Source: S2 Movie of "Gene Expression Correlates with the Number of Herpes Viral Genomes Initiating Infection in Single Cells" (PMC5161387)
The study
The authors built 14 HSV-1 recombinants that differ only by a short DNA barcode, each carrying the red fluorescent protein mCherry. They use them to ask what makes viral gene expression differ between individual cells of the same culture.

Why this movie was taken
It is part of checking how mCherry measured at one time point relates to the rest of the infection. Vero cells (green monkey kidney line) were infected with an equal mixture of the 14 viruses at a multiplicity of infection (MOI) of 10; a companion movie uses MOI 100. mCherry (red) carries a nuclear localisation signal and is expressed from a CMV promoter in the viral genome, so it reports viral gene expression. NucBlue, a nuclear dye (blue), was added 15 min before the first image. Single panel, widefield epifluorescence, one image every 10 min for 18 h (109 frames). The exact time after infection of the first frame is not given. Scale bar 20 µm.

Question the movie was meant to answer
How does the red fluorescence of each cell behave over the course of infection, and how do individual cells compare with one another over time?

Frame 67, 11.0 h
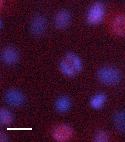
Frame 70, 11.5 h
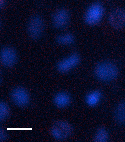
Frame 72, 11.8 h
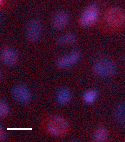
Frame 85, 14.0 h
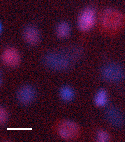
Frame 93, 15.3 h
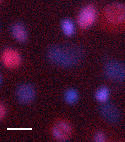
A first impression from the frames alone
Rising viral reporter is lost at division and never rebuilds for over six hours. Seen: mCherry in this cell roughly doubles between 8.5 and 11.0 h, halves over the DNA as it splits, falls to about a third by 14.0 h and stays near background to 18.0 h, while several neighbours rise strongly. Inference: envelope breakdown and spreading can explain the first drop, but an NLS protein should be re-imported when nuclei re-form, and continuing synthesis should raise it again. The virus may have been silenced, excluded from daughter nuclei or degraded during mitosis, so division could interrupt an infection that had already escaped repression. Established: 70% of infected cells that divided made no more viral reporter afterwards (PMC5676043).

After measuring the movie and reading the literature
Viral reporter fades in one dividing cell
The only herpes-infected cell seen to divide (1 of 1) lost most of its red viral reporter afterwards and did not regain it, but 1 of 9 neighbours that did not divide faded in the same hours, so the cause cannot be told.

One event limits everything here: 1 dividing cell in this movie, and none found in the paper's other two. Whether division stopped the virus cannot be tested without labelled genomes and more cells.

What is seen is this. A weakly red cell condenses its chromatin at frame 65 and separates into two masses at frame 69. The masses later lie together as one flat, blurred body. Its reporter rose from about 6 to 9 h, peaked for two frames when the cell rounded up, and returned to about the interphase level as it split. The first reader's doubling and halving are therefore largely geometry. A real loss follows: in a whole-cell disk, 8114±588 shortly after division falls to 2659±487 by about 15-16 h, while the integrated DNA stain does not change, and there is no recovery. That argues against simple loss of focus as the whole story, though very dilute cytoplasmic reporter is not excluded.

Two measurements weaken division as the cause. Accumulation seems to level off before mitosis: a broken line fits better than a straight one, with the break at frame 54-61. And 1 of 9 tracked non-dividing cells, with no mitosis in any frame, fades from 10.1±0.4 to 1.7±0.8 in the same hours.

Other measurements go the other way. The plateau depends on the window chosen: frames 50-58 are still rising. The whole-cell signal just after division is 25-40% above the plateau, so that plateau may be partly nuclear shape or focus. Seven of nine non-dividing cells end at or near their highest level. The fading neighbour is faint, drifts to the edge and also loses some DNA stain. I therefore give a stall before division 0.4 and an effect of division 0.35, and cannot tell them apart. Bleaching or turnover would drain a cell with little new synthesis, but cannot act alone, because other cells in the field brighten greatly.

The source paper does not discuss division. Its S3 Figure shows this cell before and after splitting without comment, and unlabelled traces that include rises and falls. The general phenomenon is published with proper statistics: 70% of infected cells that divided made no more reporter, with silencing and genome loss already proposed (PMC5676043). What is left is one Vero example with decline rather than a level signal and a possible earlier plateau, worth a count in a larger data set but no conclusion by itself.

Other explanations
1) Division itself ended expression by silencing or loss of genomes from the nucleus (first reader). For: 70% of dividing infected cells made no more reporter in PMC5676043; 1 of 1 here does not recover, while 7 of 9 non-dividers end at or near maximum; whole-cell signal was still above the interphase plateau just after division. Against: apparent plateau before mitosis and a fading non-divider; genomes not seen. About 0.35.

2) Redistribution or defocus with reporter conserved. For: the nuclei enlarge from about 450 to 650-750 px and blur. Against: integrated red falls about 3-fold with integrated blue conserved, and the wide disk falls too. Very dilute cytoplasmic red below noise is not excluded. About 0.2 as main cause.

3) Bleaching or lamp drift alone. Against: left cell reaches 163 and topA 53 in the same field. May drain any cell with little synthesis. About 0.05 alone.

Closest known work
Nearest: PMC5676043 (opened): HSV-1 CFP reporter in human cancer cells; 14% of infected cells divided after onset; 70% of these had a lower slope afterwards, mean 0.004, not different from zero; initial slopes equal to non-dividers. It already proposes silencing or genomes stranded in the cytoplasm. Same: expression before mitosis, no gain after. Left as new: a single Vero example in which the signal falls rather than staying level, and a possible plateau before mitosis (not described in the passages read; its Fig 5K traces were not seen).
PMC5750403 (opened): commentary repeating that most infected cells that divided became nonpermissive.
PMC7527735, PMC11237493 (search results only): cytomegalovirus IE19 tethers genomes through mitosis.

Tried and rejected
Blue-to-red bleed-through. Dropped frames 57 and 70 (excluded). Loss of DNA from the field (blue integral constant). Neighbour glow in the wide disk (masking 4, 7 or 9 px gives the same values). First tracker lost the right and lower-centre cells; a local-centroid tracker was used. Hidden mitosis in the right cell (none in 109 frames). S3 pair as a division. My own earlier claim that the stall clearly came before mitosis was narrowed after a check: it is window-dependent, and the post-division whole-cell value is higher.

